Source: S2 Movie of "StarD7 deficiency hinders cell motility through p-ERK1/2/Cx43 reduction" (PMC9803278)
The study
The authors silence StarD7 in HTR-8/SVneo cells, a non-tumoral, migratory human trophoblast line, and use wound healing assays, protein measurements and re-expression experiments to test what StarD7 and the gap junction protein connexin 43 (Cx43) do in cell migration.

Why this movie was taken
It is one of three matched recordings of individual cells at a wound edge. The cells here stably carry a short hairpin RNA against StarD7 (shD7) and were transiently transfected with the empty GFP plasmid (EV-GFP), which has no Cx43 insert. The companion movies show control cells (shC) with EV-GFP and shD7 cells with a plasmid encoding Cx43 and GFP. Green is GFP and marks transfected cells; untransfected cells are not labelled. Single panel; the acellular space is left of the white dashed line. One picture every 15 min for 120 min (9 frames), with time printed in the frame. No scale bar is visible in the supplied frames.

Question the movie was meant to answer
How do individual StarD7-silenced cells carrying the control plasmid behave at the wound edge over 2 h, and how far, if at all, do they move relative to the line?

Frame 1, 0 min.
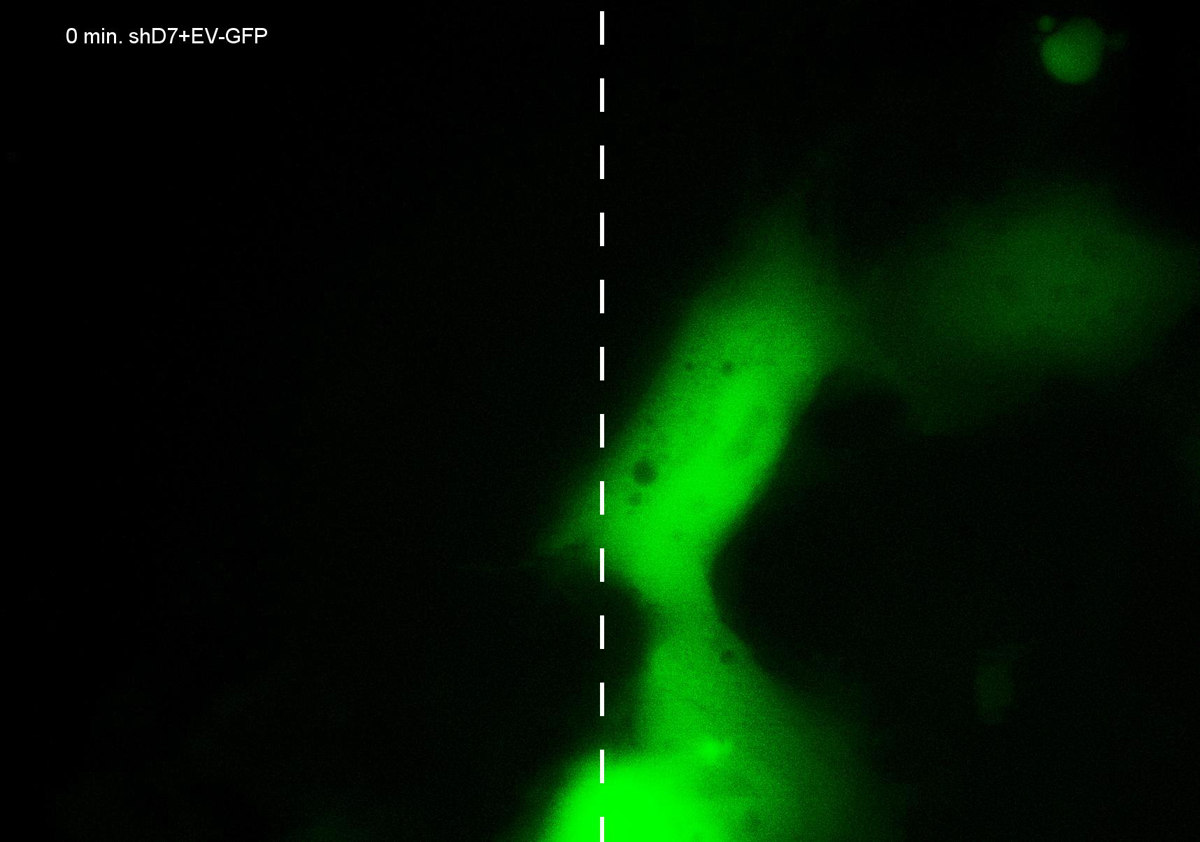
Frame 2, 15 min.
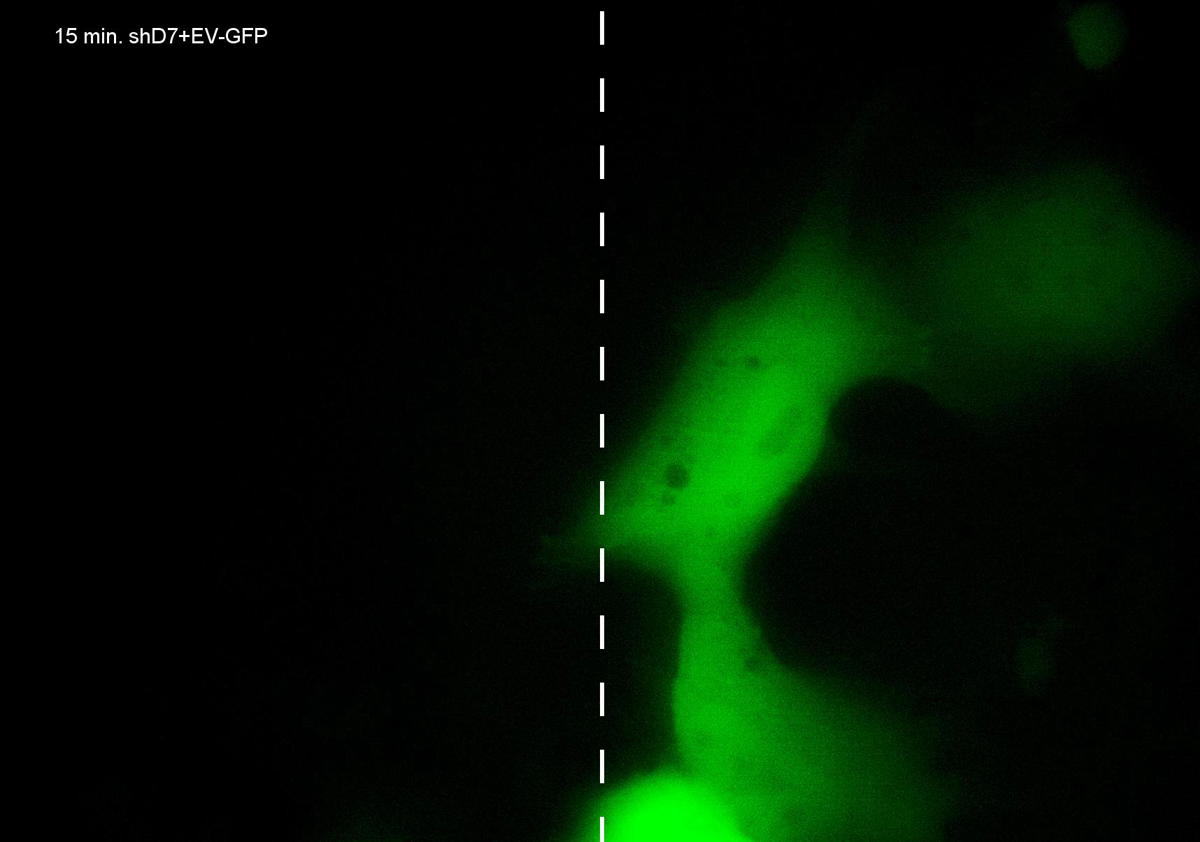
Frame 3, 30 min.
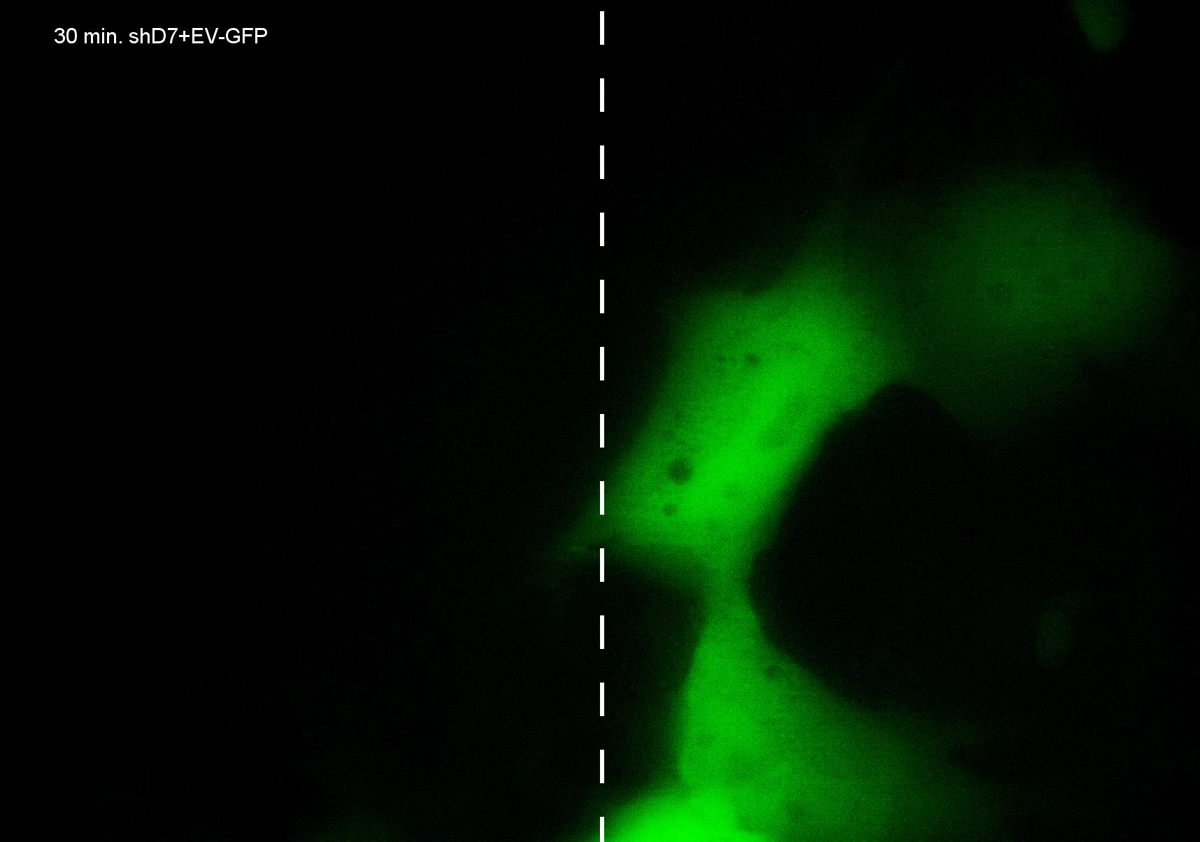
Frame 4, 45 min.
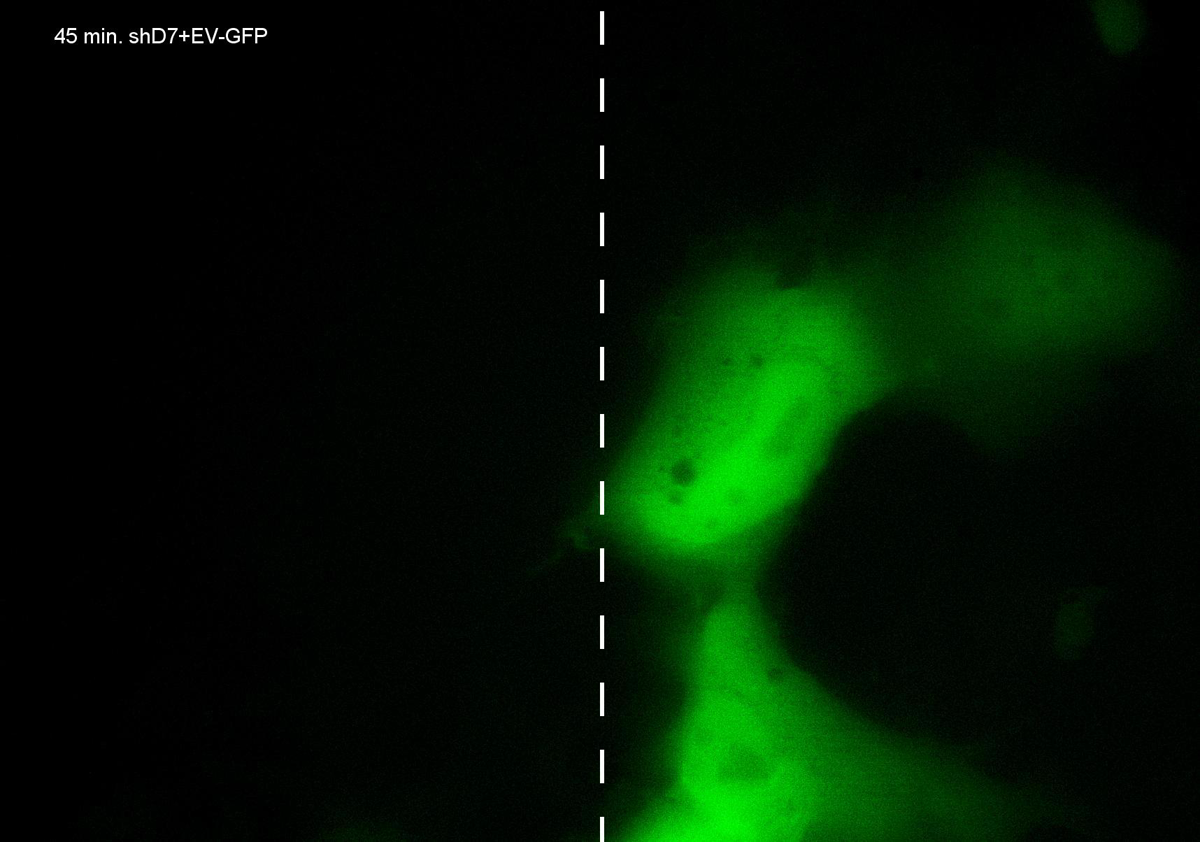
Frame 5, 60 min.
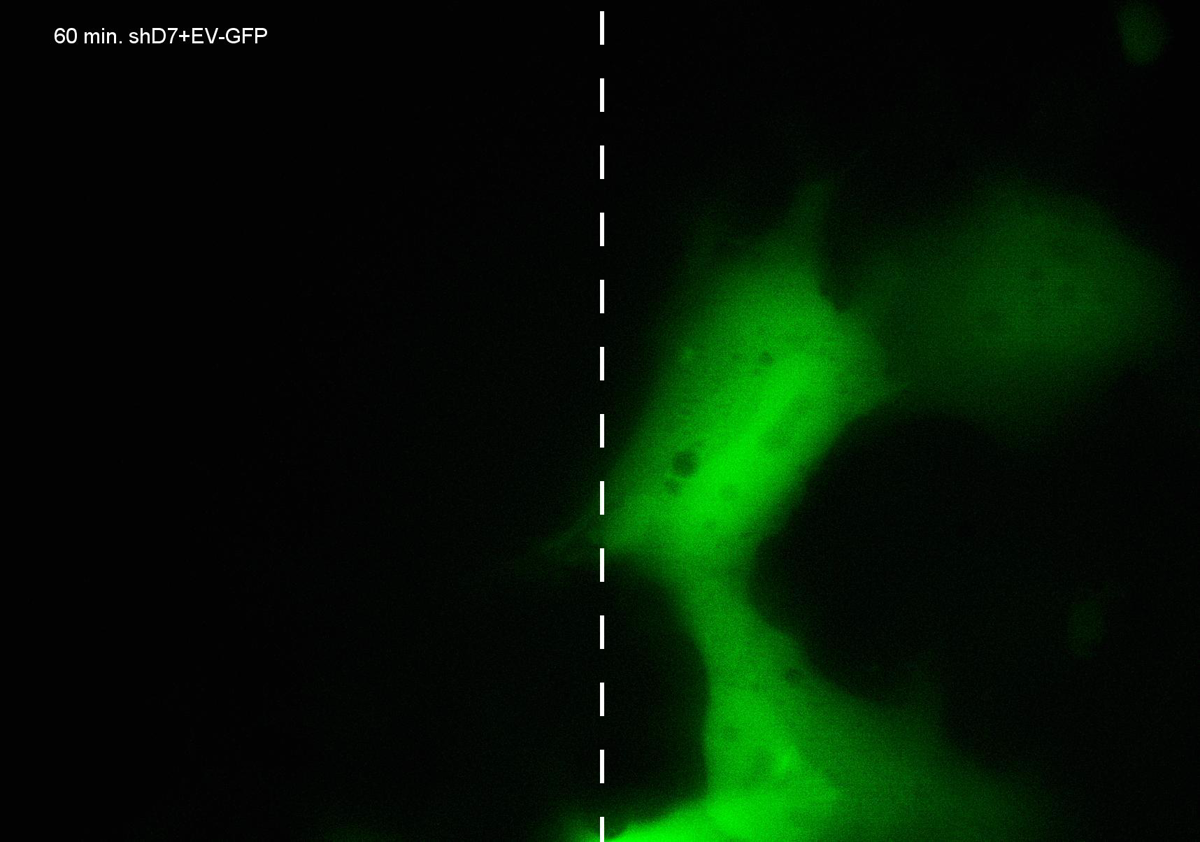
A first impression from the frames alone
The lower silenced cell keeps moving away from the wound while its attached neighbour stays put. In nearly every interval the lower cell's dark compartment moves farther from the line. Its total shift is roughly a third of the upper cell's length, while the upper cell's nucleoli make one step back by 15 min and then hold. The cell's nucleus also moves away from the wound once it can be followed (frames 4 to 9). So a silenced cell at this edge is displaced persistently, but in the wrong direction. StarD7 loss might affect directional polarity, or the sheet's forward pull, rather than motility itself; passive dragging by unlabelled neighbours or recoil of the sheet could also explain it. The notes treat this as small separate steps and never give the accumulated displacement.

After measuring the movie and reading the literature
Silenced cell shifts backward, but so does debris
One StarD7-silenced cell shifts steadily away from the drawn wound line, but the movie contains nothing known to be fixed to the dish, and two bright objects beside the cells shift the same way as far or further, so it cannot show that the cell crawled the wrong way.

What cannot be tested comes first: no object known to be fixed to the dish was found in this movie, so the direction in which any cell crawled is undetermined. The line sits at one camera position and a camera mark stays put in 9 of 9 frames, so the frames were not registered to the dish.

In the camera frame the main observation holds for its one cell. The dark compartment of the lower cell moves away from the line in 8 of 8 intervals, 137 px in total. The wound-side edge of the cell retreats by 84-121 px and its nucleolus moves about 81 px, with a further shift along the edge. So the cell as a whole is displaced, though less than its compartment. The second half of the observation is not confirmed: the upper neighbour drifts the same way by 55-59 px, about half of it after 15 min.

The cell is not alone. All 5 trackable objects end farther from the line, and 2 of the 4 others, neither obviously a spread cell, go as far or further: 168 px for a dim object, and 131 px from 15 min for a rounded one. In the first 15 min one common shift of 28 px describes 6 of 6 markers to 14 px. Afterwards rigid motion fails, with 69-70 px left over, and the right-hand labelled cell moves only 27 px in x. Pure drift is therefore out; drift or sheet flow combined with independent cell movement is the best account. If the dim object marked the dish, the lower cell would even have advanced by about 31 px (inference).

Active rearward movement remains possible, because the far side of the lower cell spreads while its front retreats. Its cause is untested. In the two companion movies the main cell, 2 of 2, moves toward the wound, but these are single chosen cells, and an attempt to measure drift in S3 failed.

The paper's legend says that the cells move toward the space, which these tracks do not show. Fig 5B plots an unsigned rate; Figs 1 and 6 give wound closure only; Fig 4 and S1 Fig already report fewer oriented MTOCs. Cx43-null fibroblasts with poor directionality are the nearest known case. What remains is one possible further example, and a practical point: border-based tracking needs a dish reference and a signed measure.

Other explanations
(1) Active rearward crawling of a mispolarised silenced cell, about 27%. For: the wound-side edge retreats 84-121 px while the opposite side spreads 164-237 px, so the whole cell is displaced; the paper has fewer shD7 cells with oriented MTOC. Against: n=1 cell; no substrate reference; rear spread exceeds the debris shift (168 px) only modestly or not at all; nucleolus only 24 px beyond the neighbour in x.
(2) Pure rigid stage drift, about 3%. For: interval 1. Against: 69-70 px rms misfit afterwards.
(3) Passive pulling by unlabelled neighbours or sheet recoil alone, about 10%. For: unlabelled-area objects move the same way. Against: the right-hand cell in the same area barely moves in x; neighbours are unlabelled, so untested.
(4) StarD7 loss as the cause: untested here. One field per condition, 1 of 3 movies with rearward movement; no count of rearward cells at control edges exists.

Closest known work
Nearest: PMC3194834 (Francis 2011, opened at passages): Cx43-null fibroblasts tracked at a wound edge, 42 cells traced per genotype; directionality 0.63 vs 0.88, slower closure, protrusions and retractions all round the cell. Same: Cx43 deficiency with misdirected protrusion at a wound edge. Left as new: only one StarD7-silenced trophoblast with a net rearward shift in the camera frame, unproven against the dish.
PMC9803278 (source, opened): less migration and fewer oriented MTOCs; no rearward displacement reported in what I read.
PMC10629497 (opened at passages): HeLa without or with Cx43; Cx43 makes the front slower but more coherent.
PMC3167843 (opened at passages): an epithelial sheet retracts opposite to the wound within minutes of cell removal; bears on recoil, different time scale.
PMC3430668 (opened at passages): StarD7 knockdown reduces JEG-3 wound closure and transwell migration.
PMC4109844 (opened at passages): coordination waves propagate backward, not cells.

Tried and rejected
First tracks were seeded with a header offset and locked on wrong spots; redone and checked on overlays. Threshold segmentation of the dim object merged with the lower cell from frame 6; replaced by a windowed centroid. Automatic dust search locked onto the dashed line; replaced by a targeted check. The (668,93) mark was detected in only 5 of 9 frames. No substrate landmark in the dim left region: clipped by compression and variable background; filopodium tips turn over. Tracking the rear fibre tip in S3 to measure drift there failed: the detected end jumped between x=1031 and 1119. My earlier by-eye statement that S3 has little drift is withdrawn. My earlier suggestion that the compartment mainly overstates the cell's motion is narrowed: the front edge also retreats 84-121 px.

